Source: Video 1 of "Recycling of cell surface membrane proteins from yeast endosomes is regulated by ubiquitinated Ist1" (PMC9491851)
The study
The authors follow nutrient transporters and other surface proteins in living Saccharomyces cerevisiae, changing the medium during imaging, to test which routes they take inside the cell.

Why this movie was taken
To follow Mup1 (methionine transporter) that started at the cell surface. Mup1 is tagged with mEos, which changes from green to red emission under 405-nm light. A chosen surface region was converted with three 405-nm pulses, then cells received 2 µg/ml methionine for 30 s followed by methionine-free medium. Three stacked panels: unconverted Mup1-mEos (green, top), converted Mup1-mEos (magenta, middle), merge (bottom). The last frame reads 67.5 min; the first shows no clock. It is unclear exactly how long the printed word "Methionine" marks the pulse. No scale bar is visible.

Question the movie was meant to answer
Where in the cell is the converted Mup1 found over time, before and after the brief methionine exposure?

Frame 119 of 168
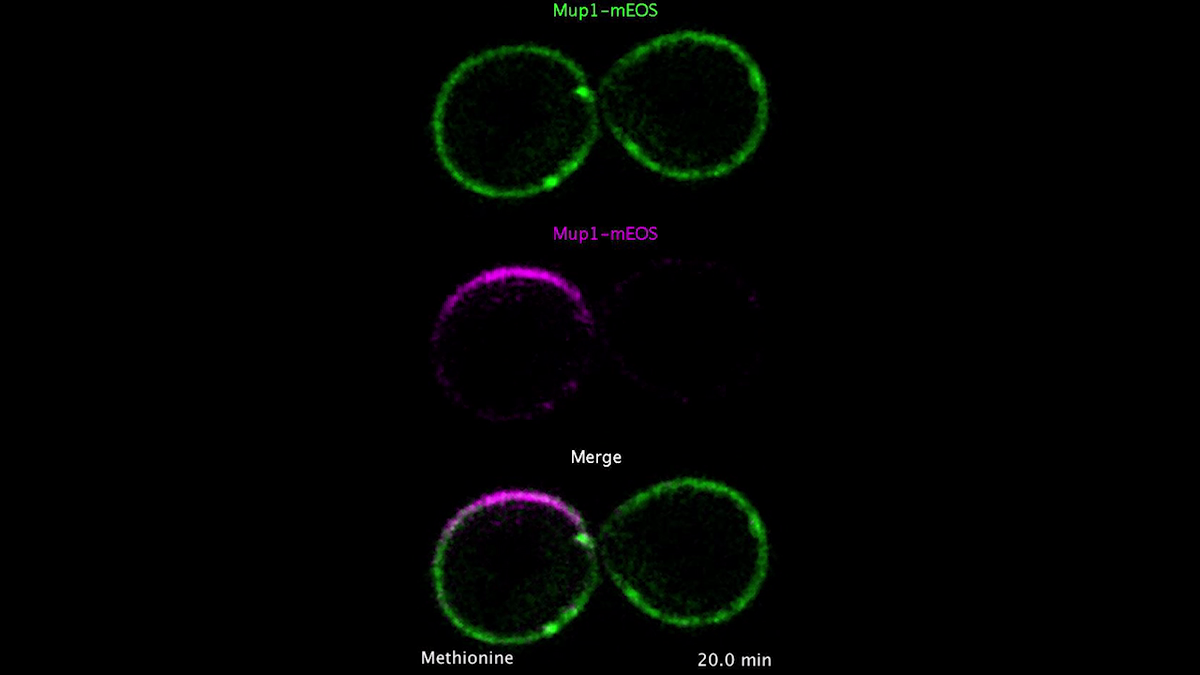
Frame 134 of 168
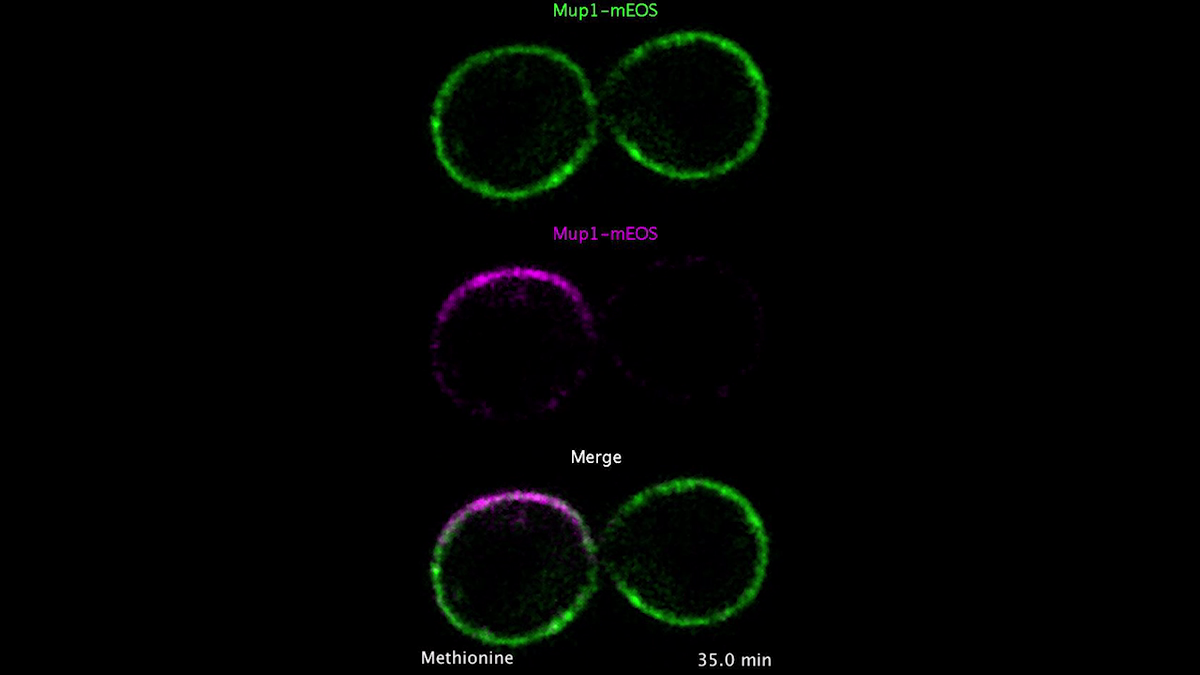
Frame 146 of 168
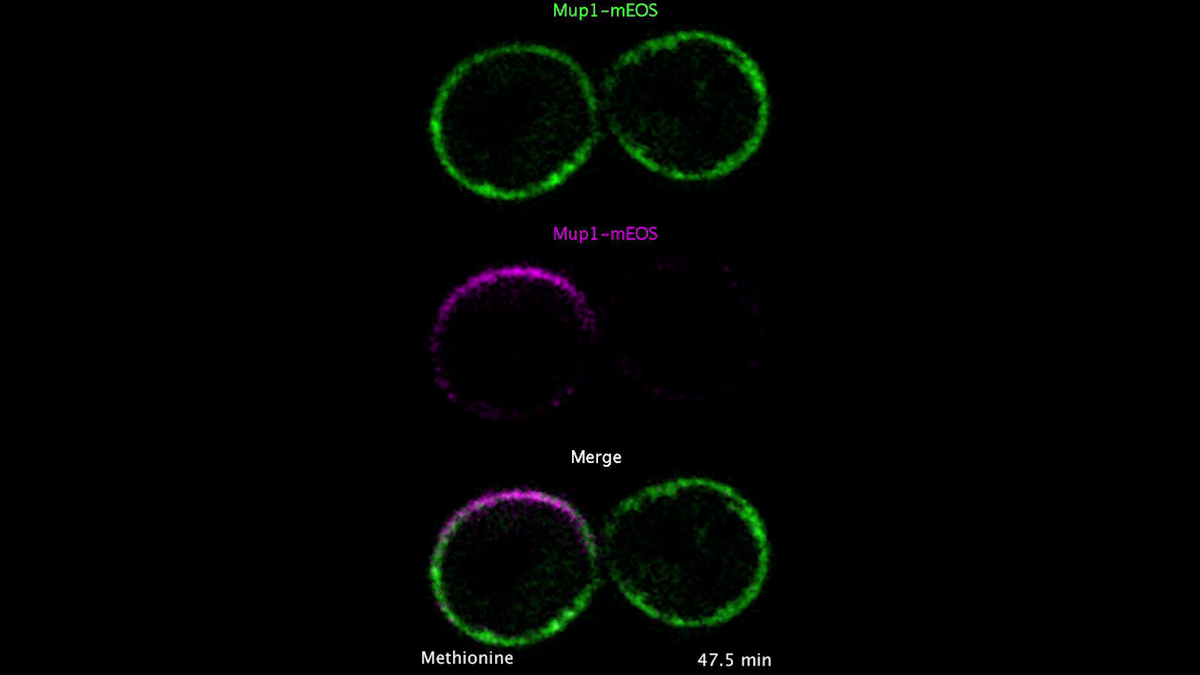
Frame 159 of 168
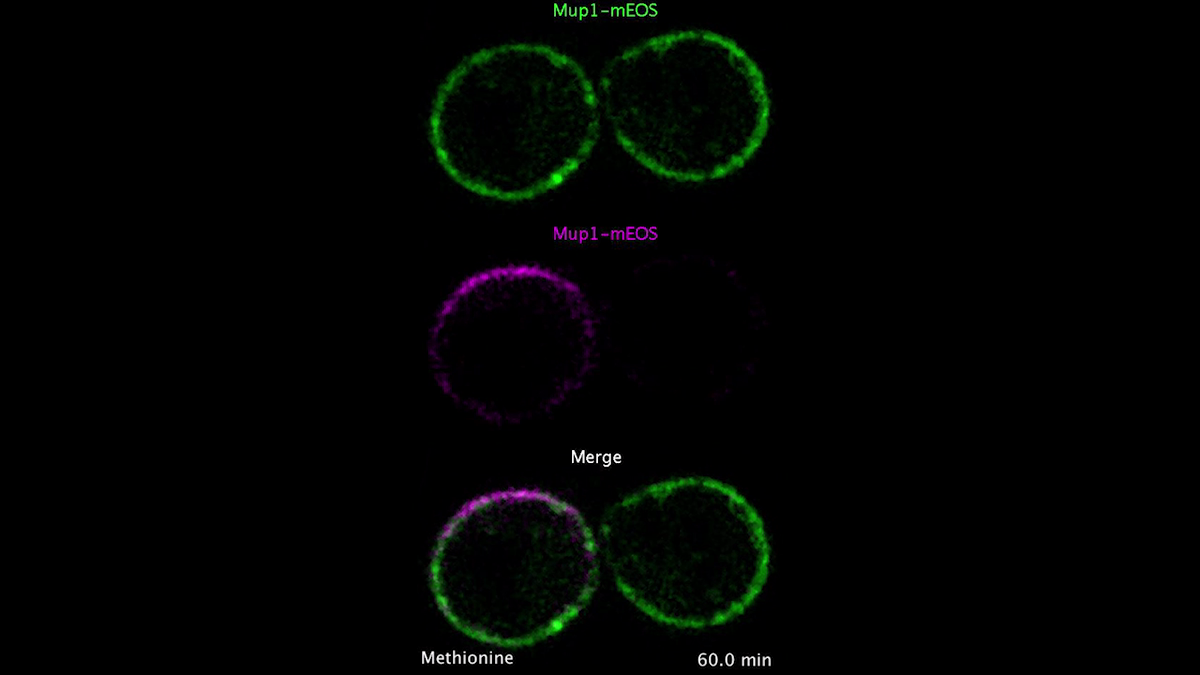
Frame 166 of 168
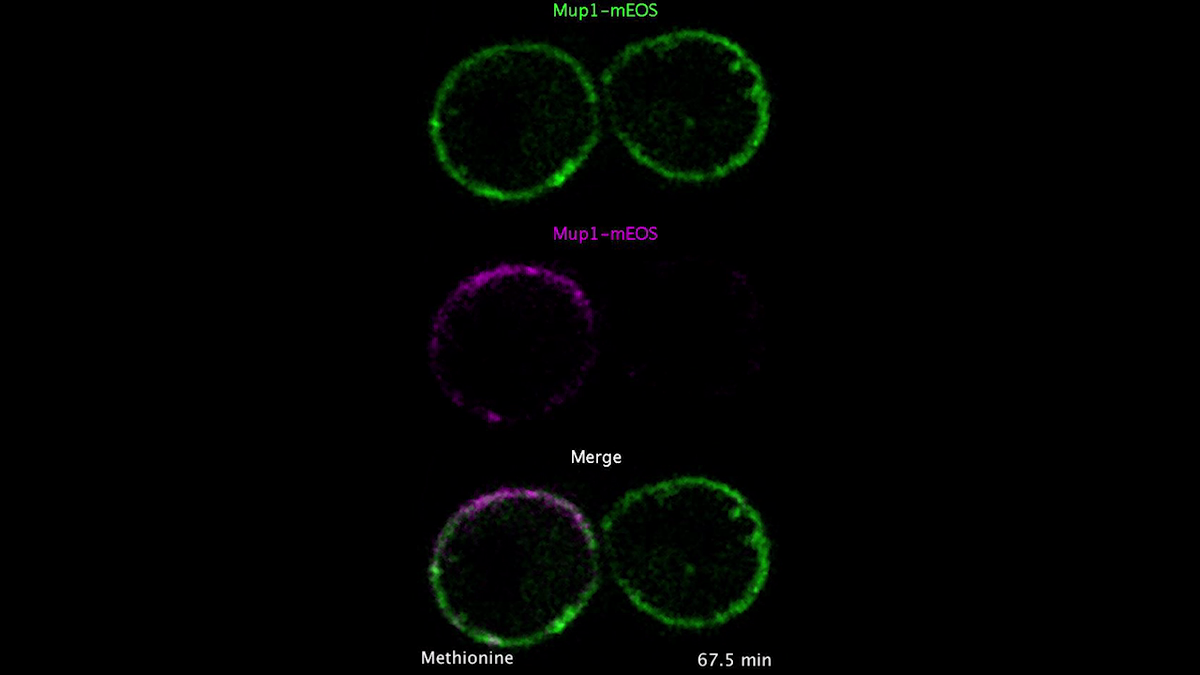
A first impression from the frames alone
An isolated converted patch appears on distant membrane, at a site that had repeatedly become dense in unconverted Mup1. Frames: a small converted patch is seen from 62.5 min and is strongest at 67.5 min. It lies at or close to a stretch that looks dense in unconverted Mup1 at 2.5, 27.5, 47.5–57.5 and 62.5–67.5 min. The other, brighter unconverted cluster nearby has no equal converted signal, which argues against simple bleed-through. Known: yeast transporters diffuse slowly in the plasma membrane, and spread from the arc should give a gradient. Inference: an endosome may have returned old Mup1 to, or beside, a domain that retains it. The patch follows the second internal spot in time, but no delivery event is seen.

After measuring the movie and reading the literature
Marked transporter appears at far cell edge
In one yeast cell, about an hour after a brief methionine pulse, a small cluster of transporter proteins marked on one side showed up at the opposite edge; whether it had rejoined the membrane or sat in a compartment beneath it cannot be told from this movie.

The question is whether Mup1 marked on one side of a yeast cell returns to the opposite membrane. The evidence is one focus in one cell, in three distinct images. The tests that would name its cause, an endosome or domain marker, blocked endocytosis, or fast 3D imaging, do not exist for this cell.

What is seen: a converted focus at the bottom of the cell, across from the converted arc, hinted at 57.5 min and strongest at 67.5 min. Signal goes from a usual 3-16 units to 33, 36 and 49 while overall converted signal falls. No earlier three-image stretch of distant rim matches it (39 against at most 26). Red relative to green rises there and not at the brightest green cluster, which argues against leakage between channels, although clipped black levels exaggerate ratios. Against this, the site was picked after looking, and singly only the last image stands out (z 10.4 against 2.4 and 3.0).

The first description needs narrowing. The focus is not isolated: an equally bright one touches the left rim at 65 min and fades by 67.5, and the brighter green cluster had a converted focus at 57.5 min. The dense site at 2.5 and 27.5 min lay 12-14 degrees away; only from 45 min is there one close by.

What causes it is untested. I lean, at about even odds, to an endosome against the membrane: a similar left-rim focus faded quickly, converted internal spots came before, and Vps4-associated Mup1 spots do occur on the rim in another movie. Several measurements go against this. That comparison spot moves along the rim, whereas our focus stays put; the focus is weaker than most internal spots once rim signal is considered, and has relatively less red. Return to a retaining domain is the main rival, at about a quarter. Sideways spread is unlikely at published rates, though I did not simulate it.

The paper does not report it: Figure 2G stops at 55 min and enlarges the other side. A reviewer asked whether red Mup1 merges into green membrane, and the authors said they could not follow it. The nearest paper is the source itself, which shows Mup1 in endosomes and moving back to the surface. Mup1 clustering in eisosomal domains and slow diffusion are also published. What is left is a lead from a single cell, worth a test with Vps4 and Pil1 markers in fast 3D.

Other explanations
1) Converted Mup1 delivered into, or beside, a retaining membrane domain (about 25%). For: fixed angle, rising signal, within about 1 px of the green rim, dense green nearby from 45 min. Against: red and green peaks offset, match absent at 2.5 and 27.5 min, brighter cluster only flashed once, no delivery seen, no domain marker. 2) Endocytic site or domain gathering local weakly converted Mup1 (about 10%). For: weak red rim exists everywhere after conversion; local green reaches 1.76 of median. Against: red/green at least triples, but clipping of black level exaggerates such a rise. 3) Noise, compression or bleach correction (about 10%). For: 2 of 3 images unremarkable singly, post-hoc site, histogram-matching correction in Methods, one cell. Against: three images at one angle, falling global red, quiet neighbour. 4) Sideways spread from the arc (under 5%). Against: compact focus with low red on both sides; published transporter D 4.5-6.0 x 10^-4 um2/s. Not simulated here.

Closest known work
Nearest: PMC9491851 (opened; source): Mup1 enters and recycles from Vps4/Ist1 endosomes, Mup1/Ist1 foci captured moving to the membrane. Same cargo, pulse and route; it does not trace converted Mup1 to unconverted membrane. Left as new: one late converted focus at the far edge, of unknown kind. PMC6603244 (opened, review): reports Busto et al. 2018, Mup1 clustering in MCC/eisosome without methionine, leaving with substrate, reversible on washout; does not address return of endocytosed protein. Busto 2018 itself was not found by my search. PMC5799302 (opened): very slow transporter diffusion, trapping of Lyp1 and Can1 at eisosomes; no recycling. PMC7860119 (opened, Mup1 passages only): eisosomal retention in starvation per abstract. PMC10399984 (abstract only): Pil1 control of eisosomal retention. PMC8504969 (opened, no match for photoconversion).

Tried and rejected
Frames as separate times: rejected, repeats. Bleed-through: disfavoured by ratios, with the clipping caveat. Noise: three-image scan finds no earlier equal, but post hoc. Radial position: about 1 px, not decisive. Persistence as proof of insertion: not accepted, though the V2 comparison is weaker than I first stated because that spot shifts and was not tracked. Summed signal as a match to internal spots: dropped, since it includes rim. Arc broadening (half-width span 86 to 98 deg) is not usable for a diffusion constant.

